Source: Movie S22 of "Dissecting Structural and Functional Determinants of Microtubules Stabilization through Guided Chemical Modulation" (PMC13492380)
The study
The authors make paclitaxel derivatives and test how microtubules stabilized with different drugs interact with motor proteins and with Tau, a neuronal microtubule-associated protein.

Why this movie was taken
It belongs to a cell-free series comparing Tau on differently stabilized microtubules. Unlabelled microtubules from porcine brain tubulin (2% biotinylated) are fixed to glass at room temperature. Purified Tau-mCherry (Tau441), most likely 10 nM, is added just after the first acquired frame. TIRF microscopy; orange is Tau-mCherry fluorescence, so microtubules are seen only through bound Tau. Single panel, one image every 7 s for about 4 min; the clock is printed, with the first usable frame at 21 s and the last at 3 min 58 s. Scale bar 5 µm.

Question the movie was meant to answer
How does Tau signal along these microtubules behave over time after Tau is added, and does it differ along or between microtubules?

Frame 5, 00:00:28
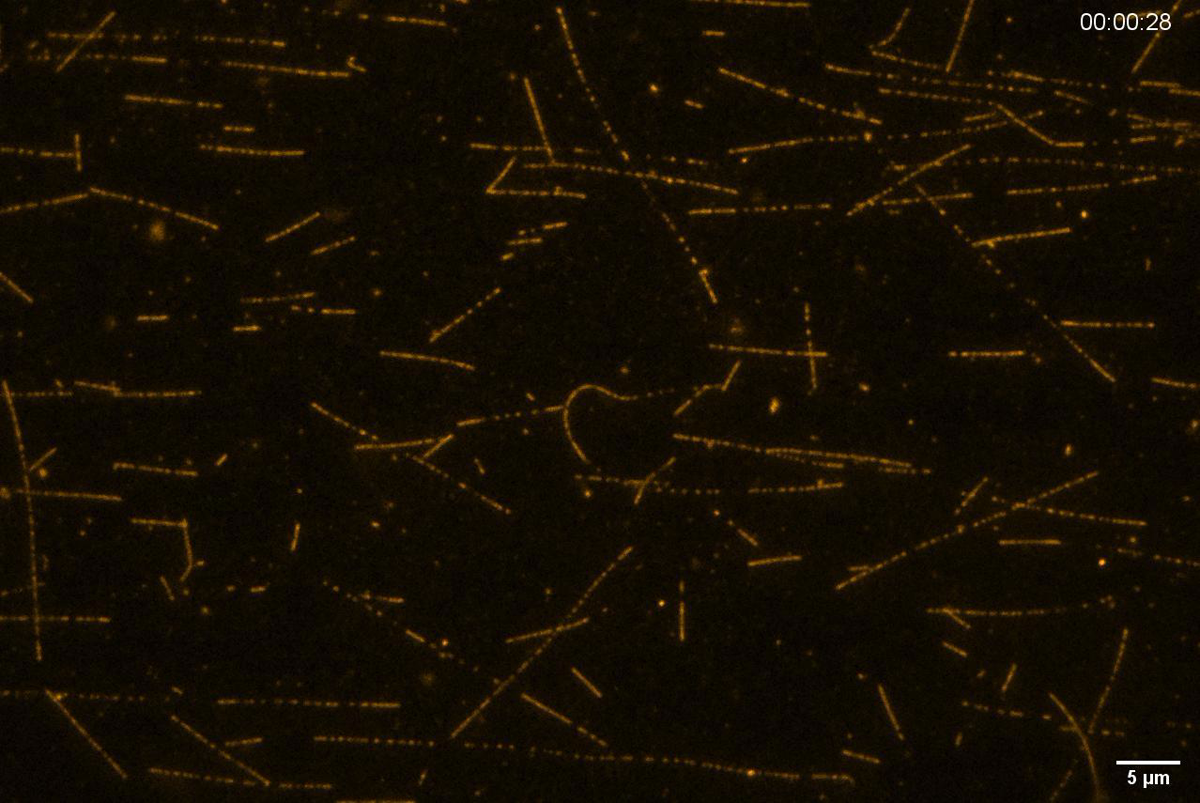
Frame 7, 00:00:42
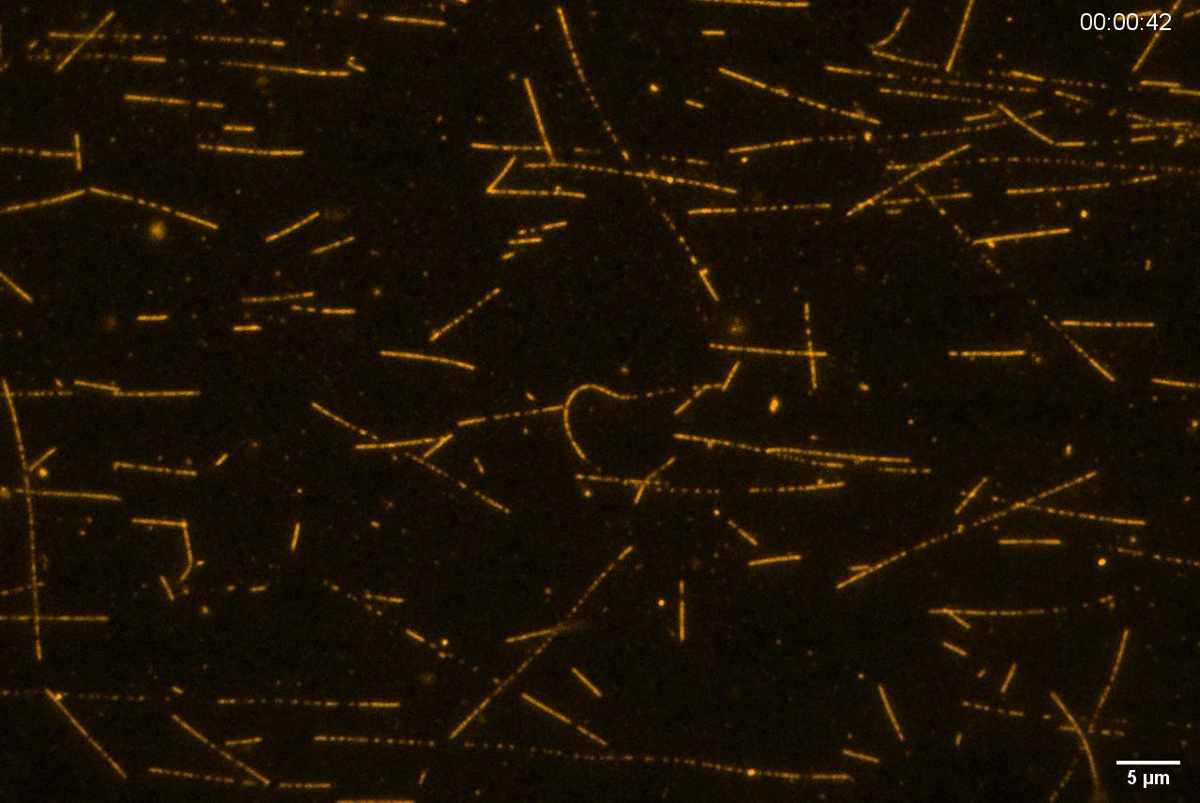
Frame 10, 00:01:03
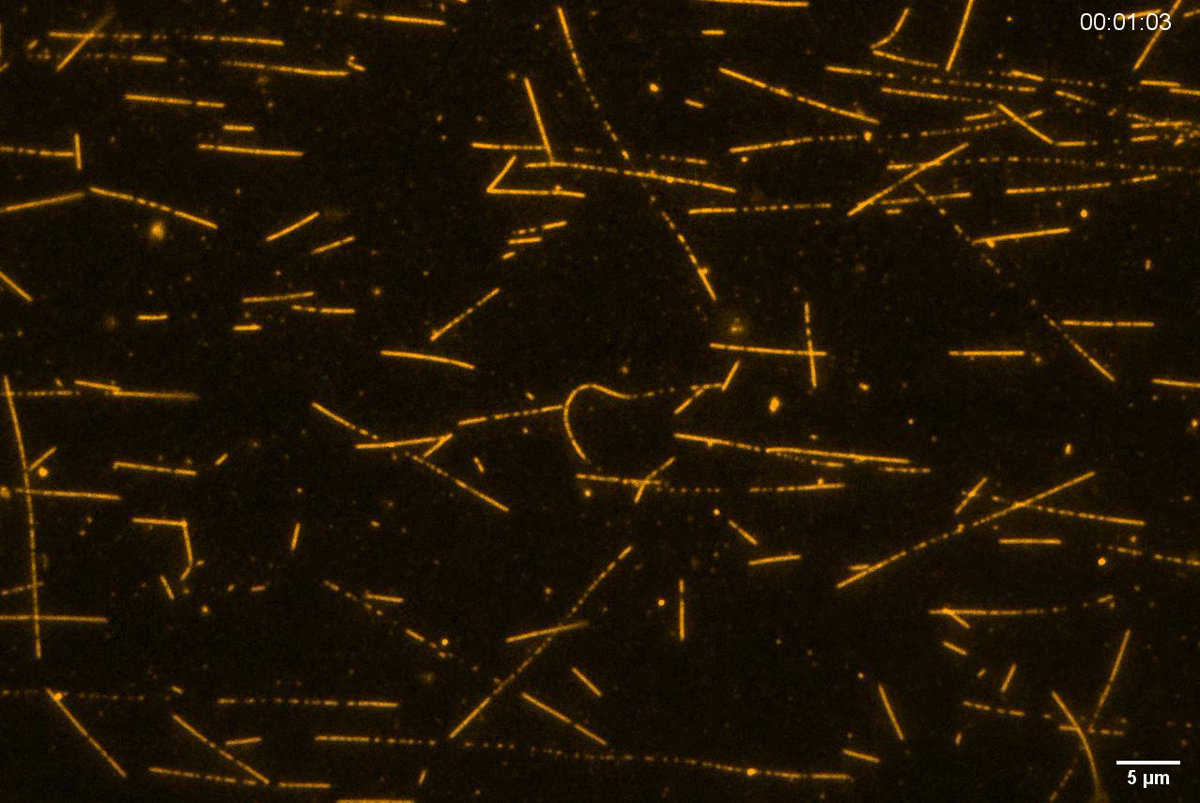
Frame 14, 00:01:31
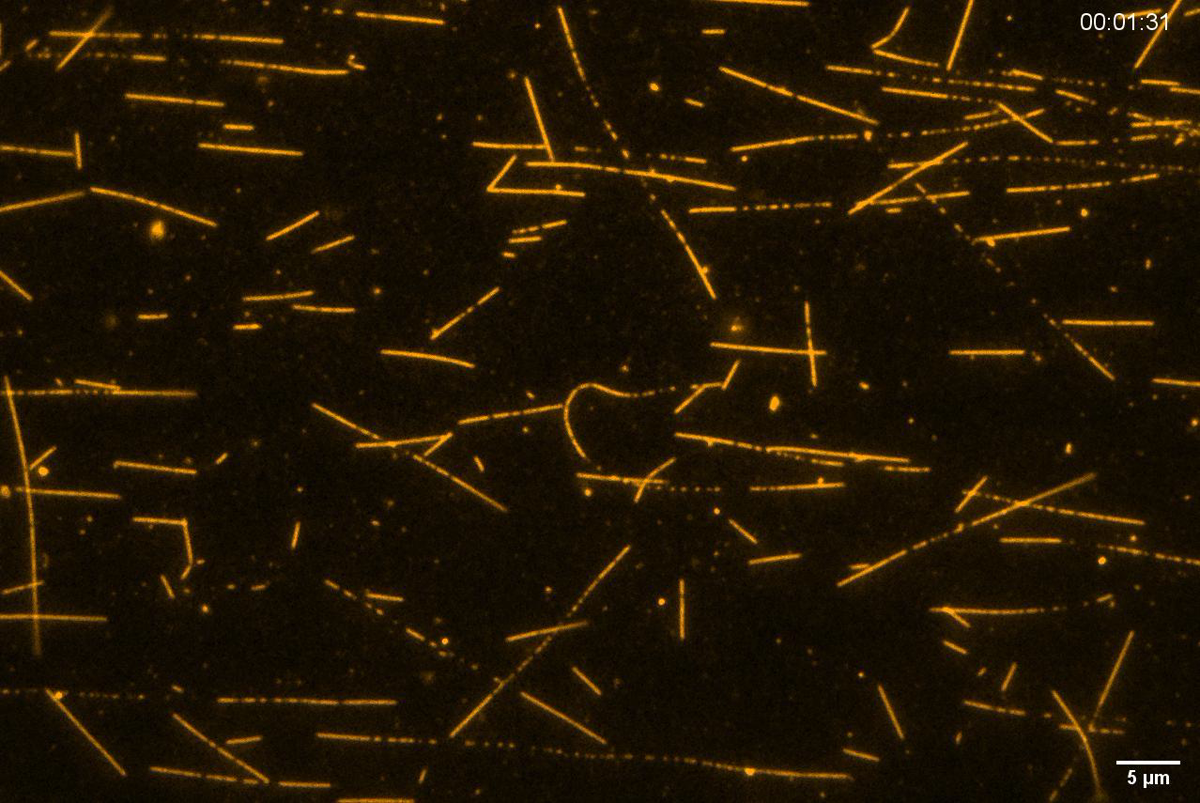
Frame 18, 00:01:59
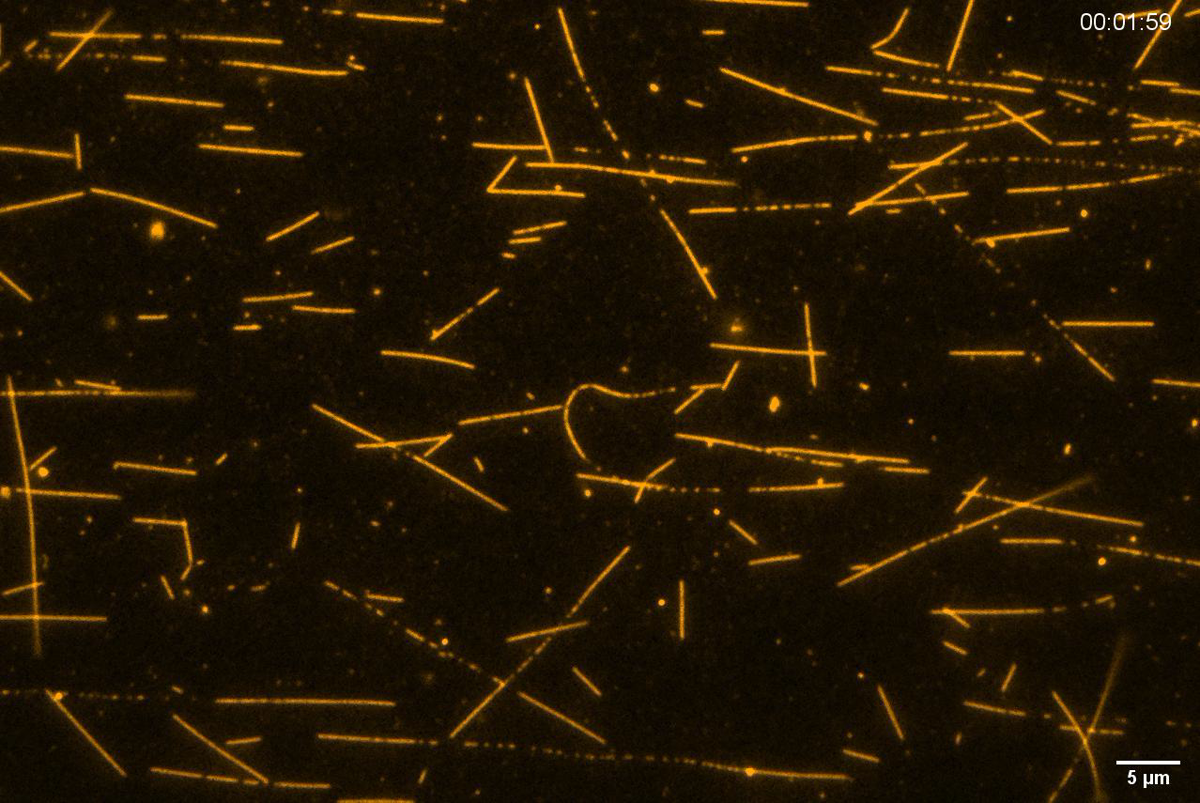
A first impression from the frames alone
Tau patches have two fates: edge-growing or arrested at nearly fixed size. Frames: similarly spotted stretches diverge in the same chamber. Patches on the long diagonal and the curved microtubule lengthen and merge, whereas rows of spots on the beaded microtubule remain small and separate for almost the whole movie, despite gaps of roughly a micrometre or less. Established: cooperative Tau envelopes grow at their edges. Inference: a single growth rate with random starting sites does not readily explain long-lived small patches that neither grow nor disappear. They may be pinned by lattice defects, drug-rich borders or protofilament-number changes, or they may be a different Tau state such as small clusters.

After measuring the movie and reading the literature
Stalled Tau patches restart when Tau is raised
In one field of drug-stabilized microtubules, some stretches keep small Tau patches nearly stalled for four minutes while neighbouring stretches become fully coated, but 50 of 51 stalled patches spread and merged within about a minute in the next recording, made after more Tau was added.

First, the limits. The cause of stalling is untested: there is no titration, no chamber kept at 10 nM for longer, and no view of the lattice. In the one independent Tau movie measured (1a by file order), 89 of 96 patch territories filled and only two doubtful ones stalled. The claim is therefore confined to one field, shown in two successive recordings.

What is seen: Tau first appears as spots about a micrometre apart. On ten hand-chosen filaments, 78 of 145 territories filled in four minutes and 67 did not. The contrast can be sharp along one filament: seven neighbouring patches at no more than 0.7 nm/s per edge, then eleven at 3.3-6.3. Stalled stretches are a minority, about a tenth of filament length field-wide.

'Two fates' is too strong. Rates form a skewed continuum, only 26 of the 67 unfilled patches stayed within 0.16 um of their starting length, and the 51 slowest brightened with one fading. Stretches nevertheless matter: neighbours share rates, while starting brightness and mean width do not separate slow from fast.

The most useful test is the paper's next recording, which shows the same field after Tau was raised. The same bead pattern is present at its start (median r=0.92; 42 of 51 slow territories clearly beaded), and 47 of 51 fill within 42 s and 50 of 51 within 63 s. The patches were not permanently pinned and could become ordinary envelopes. But fluid exchange also moved the filaments, so concentration is not cleanly separated from flow or loosened tension.

The best account, at about 55%, is that lattice permissiveness varies along a microtubule and 10 nM Tau is close to the growth threshold on some stretches. This is inference. Gap Tau differs little, and one 1a stretch with raised diffuse Tau filled late, against a simple affinity model. A mixture of protofilament numbers exists for FTX2 but also for 1a, so it does not explain the difference. Equal brightness after filling argues against height on three of four filaments; the fourth, bottom-left, is dimmer where it was slow.

The source text gives average coverage and full coating at 40 nM; I found no description of stalled stretches. Its Tau figure could not be opened. Edge growth and lattice dependence are known. What remains is a counted, single-field case of uneven envelope growth that higher Tau, or the accompanying flow, releases.

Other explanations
1. Tension from surface attachment, relieved by flow: about 15%. For: filaments moved at the exchange. Against: still-attached beaded rows also filled. Untested.

2. Surface height or illumination: about 8%. Against: once filled, slow and fast stretches are equally bright on three filaments (189/189, 136/140, 179/179). For: bottom-left is 119 vs 137; the long lower diagonal cannot be used because it detached.

3. Permanent pinning by defects or drug-rich borders: about 5%. For: fixed positions for minutes. Against: 50 of 51 released. Pinning that higher Tau overcomes is not excluded and falls under the best explanation.

4. A different Tau state: about 5%. Against: equal initial brightness, brightening, conversion to full coating.

5. Random starting sites and patch spacing with one rate: about 5%. Against: equal widths with different rates; neighbour correlation. For: a continuous rate distribution, and a weak width correlation.

6. Growth competence spreading from coated stretches: about 7%. For: filling time rises away from the coated end on the long diagonal (rho 0.91), curved (0.64) and bottom-left (-0.69, coated end at right). Against: not significant on two others; a standing lattice gradient would look the same.

Protofilament-number mixture as cause: Figure S2 shows a mixed FTX2 population, largest at 14, but these are GMPCPP-assembled microtubules and 1a is also mixed yet showed almost no stalling, so it is not specifically supported.

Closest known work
Nearest opened: PMC13492380 (source) - same movies, average coverage at 10 nM and full coating at 40 nM. Left as new: within one microtubule, stalled rows beside growing stretches, with same-site release counted (50 of 51).

PMC13128492 (opened, passages): envelopes grow and shrink at boundaries; phosphorylation, not stretches of lattice, is the variable.

PMC13619133 (opened, passages): envelope formation depends on lattice spacing, comparing lattices between microtubules (cites Siahaan 2019, 2022 and Tan 2019).

PMC9589210 (opened, passages): nonuniform Tau patches on taxol microtubules that form as Tau rises; no edge rates by stretch in the passages read.

PMC8713758 (opened, passages): stabilizing drugs can cause protofilament-number switches within a microtubule; no Tau.

Siahaan 2019/2022 and Tan 2019 were not found by search and not read; they may contain similar kymographs.

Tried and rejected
Two discrete fates: a skewed single distribution fits better than two Gaussians, though other mixture fits were inconsistent. Permanent arrest: 50 of 51 released. Repeat in the second drug movie: not found by the same kind of measure, 2 of 96 and both doubtful; my earlier statement that it repeats weakly is withdrawn. Brightness as predictor: none at 21-28 s; difference at 42-56 s (0.40 vs 0.53) may include growth. Height: not supported on three of four usable filaments. A universal sweep from coated stretches: not consistent. Protofilament mixture: not specific, see rivals. si_025-si_027 proved to be cell movies. The first territory script failed and was rerun.

